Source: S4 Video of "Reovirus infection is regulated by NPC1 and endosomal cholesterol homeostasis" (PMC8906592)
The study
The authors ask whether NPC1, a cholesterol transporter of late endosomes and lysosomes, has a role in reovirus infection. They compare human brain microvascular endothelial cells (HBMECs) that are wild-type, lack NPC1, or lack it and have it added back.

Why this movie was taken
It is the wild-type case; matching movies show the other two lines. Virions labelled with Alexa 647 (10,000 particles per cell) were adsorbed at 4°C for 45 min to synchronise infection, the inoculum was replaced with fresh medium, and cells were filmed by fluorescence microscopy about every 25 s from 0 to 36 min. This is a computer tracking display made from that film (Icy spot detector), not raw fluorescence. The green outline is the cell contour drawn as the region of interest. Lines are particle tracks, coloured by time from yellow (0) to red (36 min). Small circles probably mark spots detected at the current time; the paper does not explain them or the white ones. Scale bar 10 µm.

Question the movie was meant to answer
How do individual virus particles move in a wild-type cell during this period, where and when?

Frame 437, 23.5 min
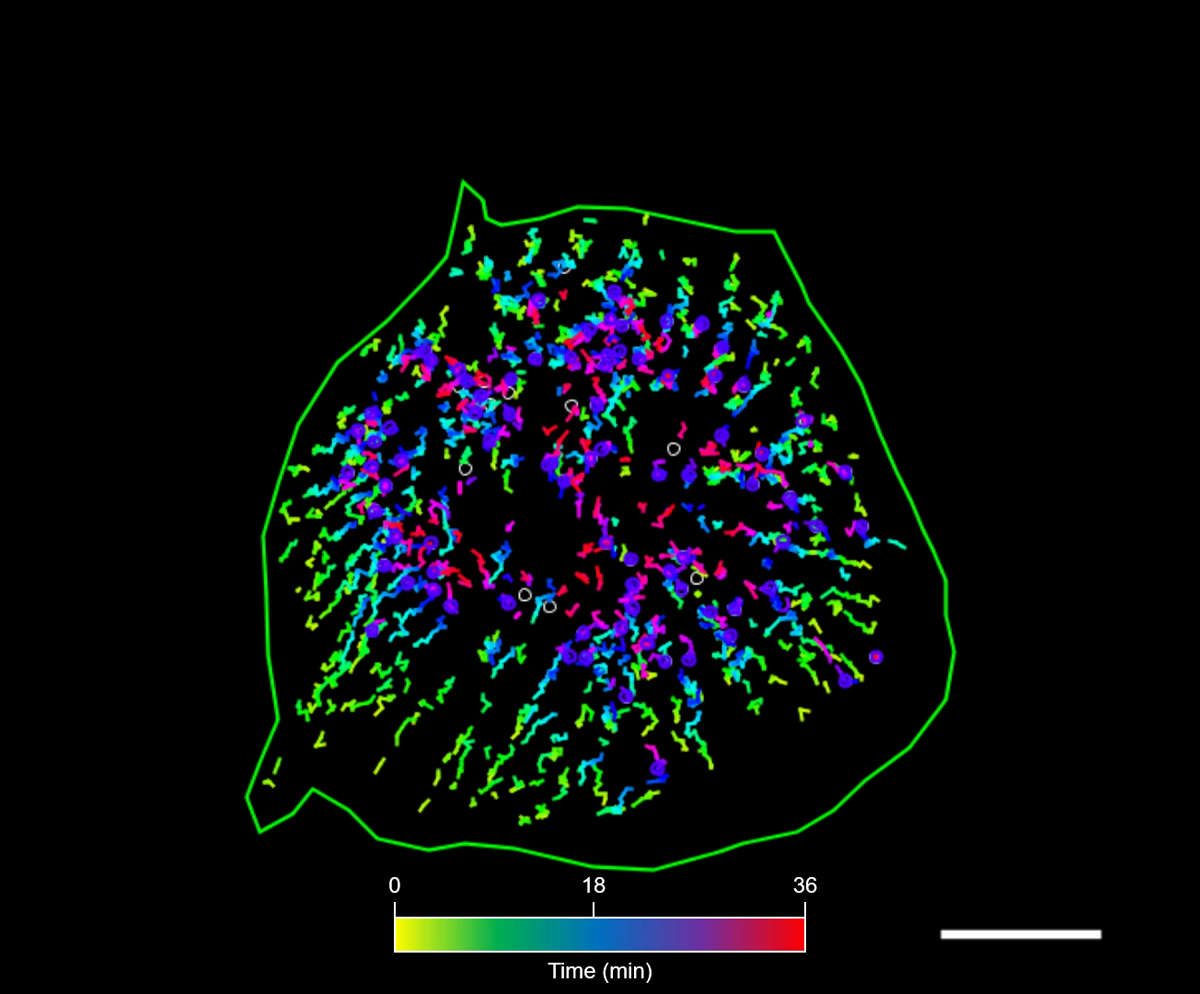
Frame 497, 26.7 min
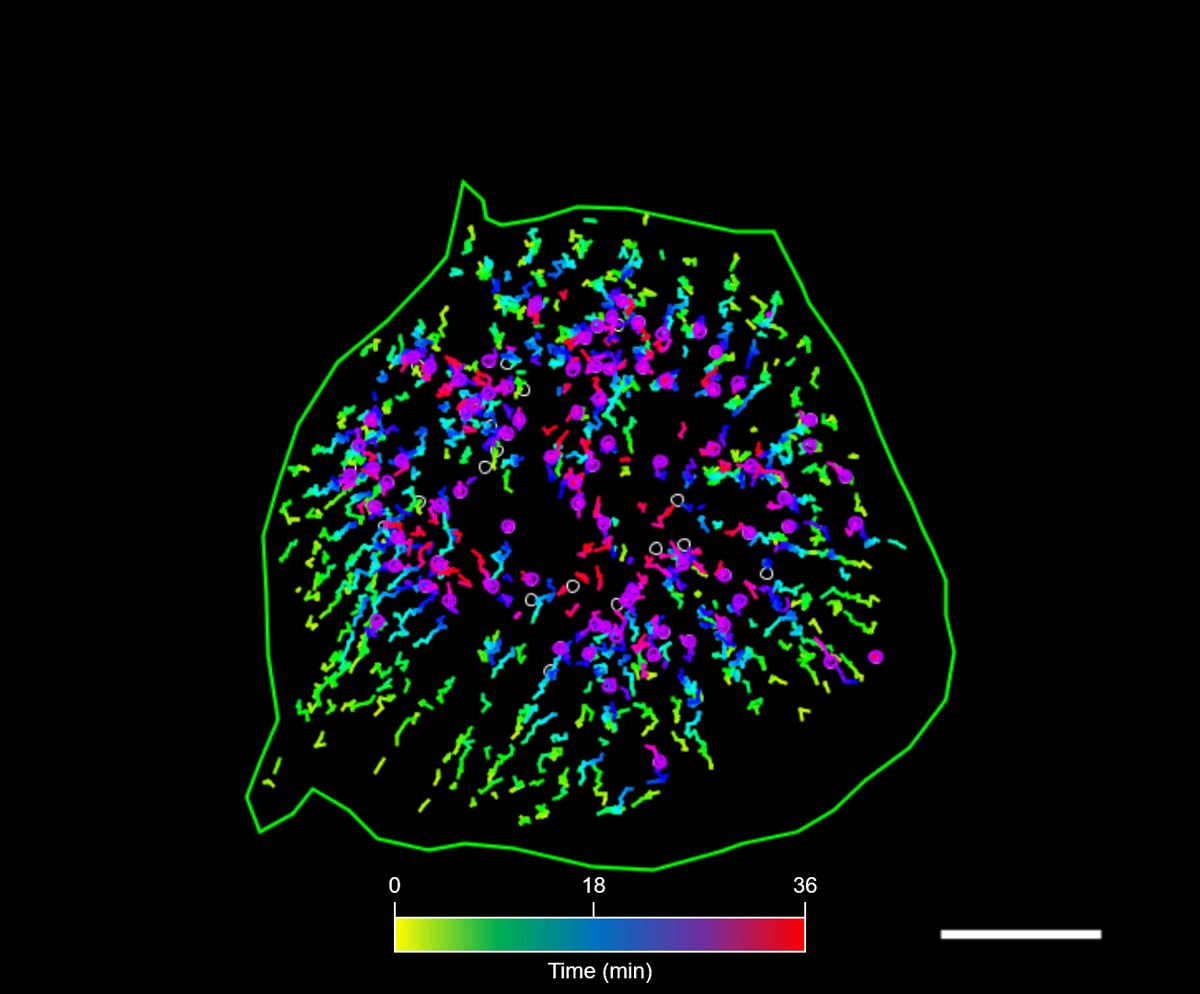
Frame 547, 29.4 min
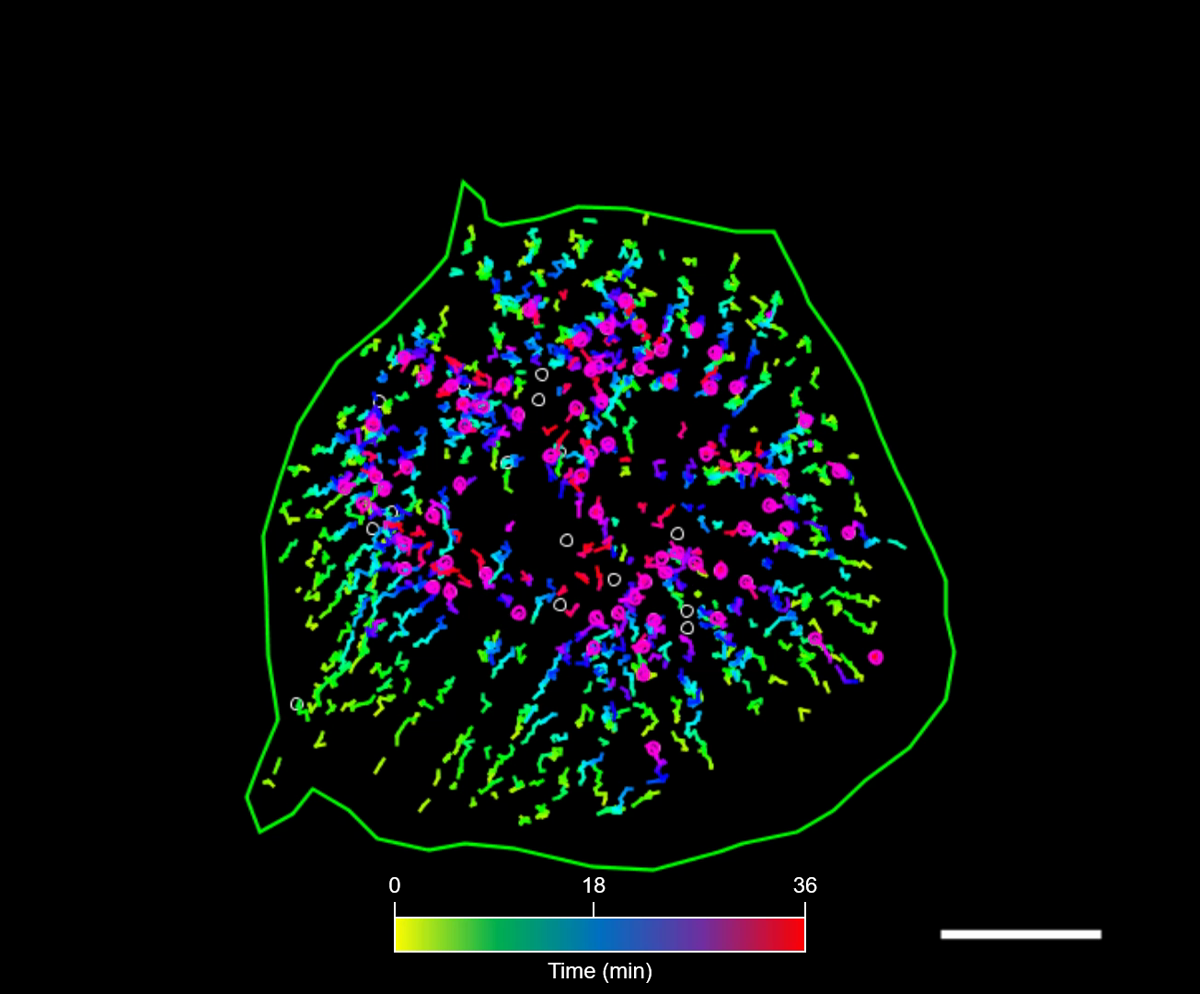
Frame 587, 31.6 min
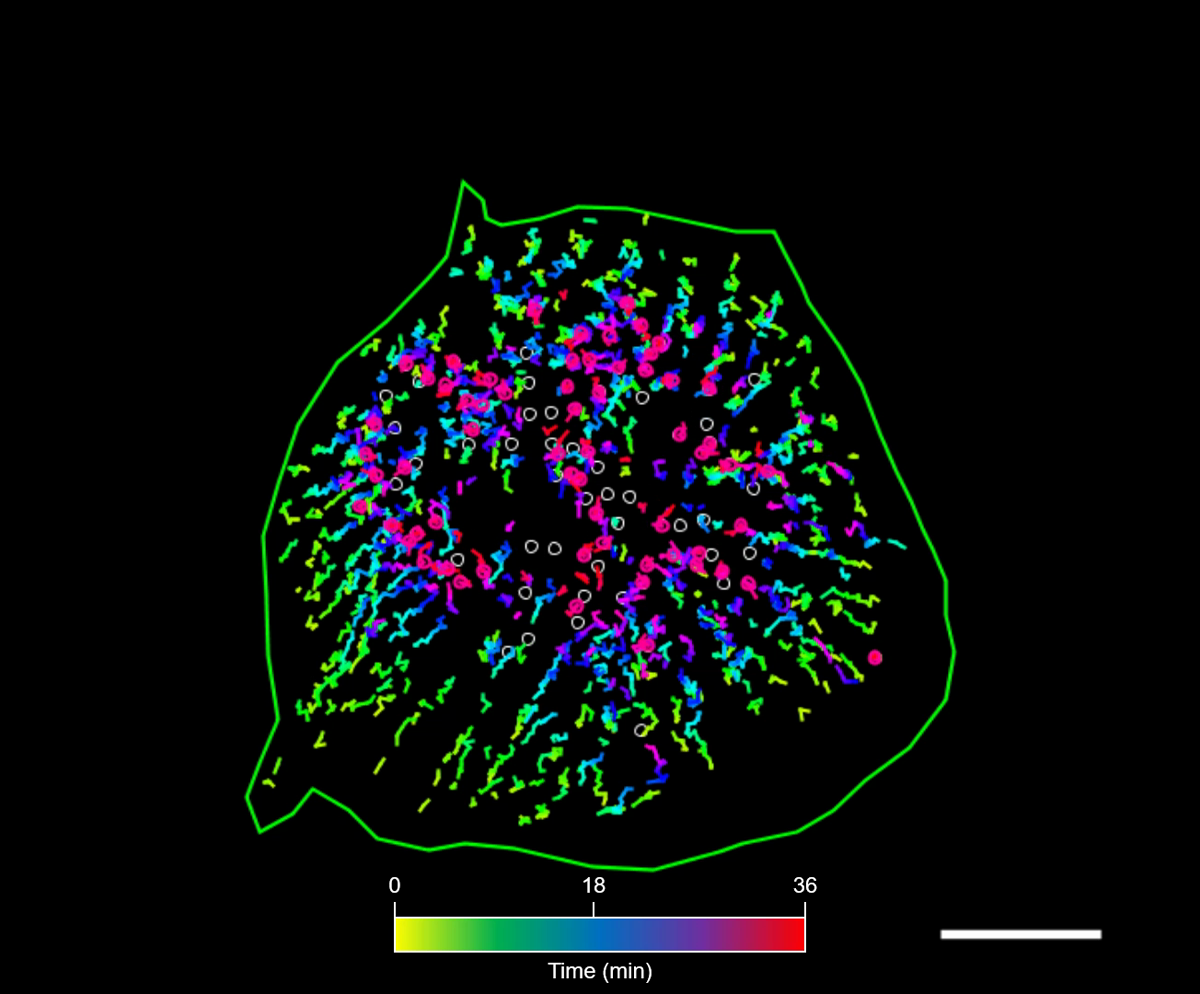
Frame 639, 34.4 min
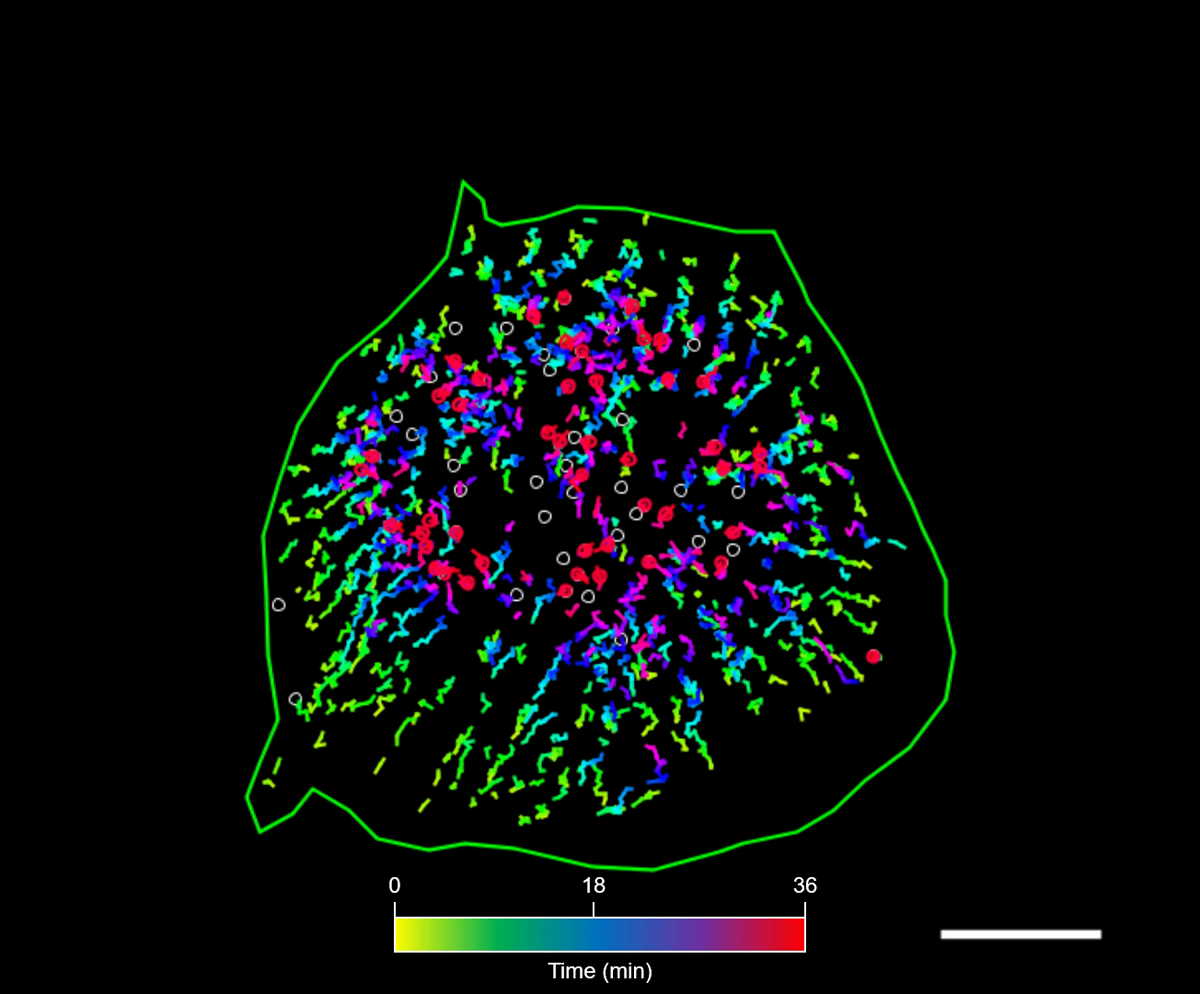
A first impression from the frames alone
A virus left behind by the retracting margin is reeled in late and speeds up. Seen: one virus near the lower margin remains after its neighbours have moved inward, and its isolated track continues to about 31 min. The notes follow successive unlinked spots from there over a nearly straight path of about 6 µm to the body's edge, speeding up from about 9 to 30 nm/s, starting nearly 4 µm outside the granular cytoplasm. Established: surface papillomavirus rides retrograde actin flow along filopodia and retraction fibres at about 2 µm/min (PMC2518865). Inference: it was riding a retraction fibre or thin sheet while still outside the cell. Acceleration could instead reflect recoil of a fibre after an adhesion lets go. No drawn track covers this journey, so track statistics omit the film's clearest directed movement. Reovirus surfing of this kind would be worth confirming.

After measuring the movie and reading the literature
One late virus drifts inward across cell's fringe
In one cell, one late virus particle travels several micrometres inward and speeds up near the end, but it lies over the cell's still-spread thin fringe rather than outside a shrinking edge, nearly half of its apparent late speed comes from an unmarked switch to one picture a minute, and no clear second case was found.

Not tested: what moves this virus. No membrane, actin or outside-only virus marker was filmed, and brightfield contrast failed during the fast phase [13, 21]. No clear repeat was found in the two other cell lines [40].

What is seen is one particle in one wild-type cell. S4 is drawn from raw film S1; after registration the unlinked white circles fall on one continuous spot [9, 11, 12, 15]. From 29.8 to 34.9 min it moves 4.7 µm almost straight inward while a stuck spot stays put [15, 20]. The drawn track does stop before this, as the reader said [4, 12].

Two parts of the account change. First, timing. S1's printed clock shows about 26 s steps to 27:46, a two-minute gap, then one image a minute; S4 shows all steps as equal [7]. Nominal speeds of 16-20 rising to 30-44 nm/s become 5-8.5 rising to 17-23 [11]. A speed-up of about 2.5-fold remains, on three steps. The KO and KO+ films slow to one frame a minute in the same way [7], so late speeds read from S4-S6 by even spacing would be inflated nearly twofold. That is the most useful result here.

Second, place. A ruffling edge lies 3-5 µm outside the virus through most of the approach and shifts under 2 µm while the virus moves over 7 µm [10, 14, 25, 40]. The authors' own outline encloses a broad lamella at 24 min [24, 30]. So the body contracts while the margin largely stays, and the virus is within the cell's footprint. Edge detection is weak after 34 min, so late retraction is possible [25].

Inward drift itself is ordinary: 95 of 125 peripheral WT tracks, 33 of 52 KO, 78 of 146 KO+ [40]. Speeding up is not: 19 of 55 WT tracks that moved at least 2 µm inward, against 14 that slowed; 0 of 10 KO; 5 of 34 KO+ [40]. Among isolated late tracks, 0 of 5 KO and 1 of 18 KO+ moved 2 µm inward, the latter without marked speed-up [40].

I favour rearward flow or contraction of the lamella (about 60%): the path is straight and speeds are at or below those of HPV on actin protrusions (37 nm/s) and beads on lamellipodia (46 nm/s) [31, 34]. A vesicle inside the cell remains possible; tether recoil is unlikely because speed is sustained.

The source paper reports late perinuclear recruitment but, in the passages read, no speeds or straggler [23]. Nearest known work is HPV riding actin flow [31]; what is left is a single-particle lead for reovirus.

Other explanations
1. Virus inside a vesicle, on actin or microtubules (about 25%). For: many particles should be inside by 30 min; aquareovirus goes slowly at the edge (0.06 µm/s), then faster (0.23 µm/s) [32]. Against: about 0.02 µm/s here, far below reovirus axonal transport at 0.9 µm/s [37]; minute sampling could hide bursts.
2. Retraction fibre or sheet outside the cell, as proposed (about 5%). Against: ruffling edge beyond it [14, 40]; authors' membrane outline at 24 min encloses a broad lamella [24, 30]; no fibre seen on the path. A fibre lying over the lamella is not excluded.
3. Recoil of a released tether (about 3%). For: speed-up. Against: recoil should decay, while 17-23 nm/s is sustained over three minutes [11]. One-minute frames test this weakly.
4. Different particles joined (about 5%). For: dim spot and 60 s steps. Against: nearly no competing detections [11, 14].
5. Timing alone explains the speed-up: rejected; it explains the jump at frame 58 and about 1.8-fold of the late speed, but a true-time rise remains [11, 20].
6. Stage drift: rejected [15].

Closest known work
Nearest: PMC2518865 (opened, passages [31]): HPV-16 rides actin retrograde flow on filopodia and retraction fibres, 2.2 ± 0.8 µm/min, stopped by cytochalasin D and blebbistatin. Same: slow, directed, toward the body. Differs: other virus, narrow protrusions, about 2-9 times faster, mechanism tested. Left as new: at most one mammalian reovirus particle over a broad lamella, cause untested.
PMC2777510 (opened, passages [33]): drift on actin flow is common to most viruses analysed; its table lists reovirus surface motion as confinement before clathrin uptake.
PMC6256031 (opened, passages [32]): internalised aquareovirus, slow on peripheral actin then faster; 3 or more times faster than here.
PMC5299216 (opened, passages [34]): beads on lamellipodia, 46.6 nm/s.
PMC7065821 (opened, passages [37]): reovirus in neurons, 0.9 µm/s.
PMC8041799 (opened, no passage matched [36]); PMC4785137 (opened, no reovirus match [39]).

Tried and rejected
Stage drift: rejected [15]. False linking: unlikely [9, 11]. Even time spacing: wrong by burned-in clocks [7]. 'Clearest directed movement in the film': WT automatic tracks reach at most 17 nm/s over about 3 min, below this particle's 19 nm/s, but KO has 6 of 83 and KO+ 7 of 195 tracks at or above 17 (maxima 26, 33; possible linking errors), so the speed is not unusual across films [18, 20]. General speed-up near the body: came out against [40]. Repeat of a lone late drawn-in virus with speed-up: not found in KO or KO+ [40]. Brightfield flow during the acceleration: too noisy to test [13, 21]. The automatic lone-track test does find this particle's mid-film fragment (23.5-29.8 min, 3.6 then 5.1 nm/s), but its gate did not carry it through the fast part, so fast late cases elsewhere may be missed [40].

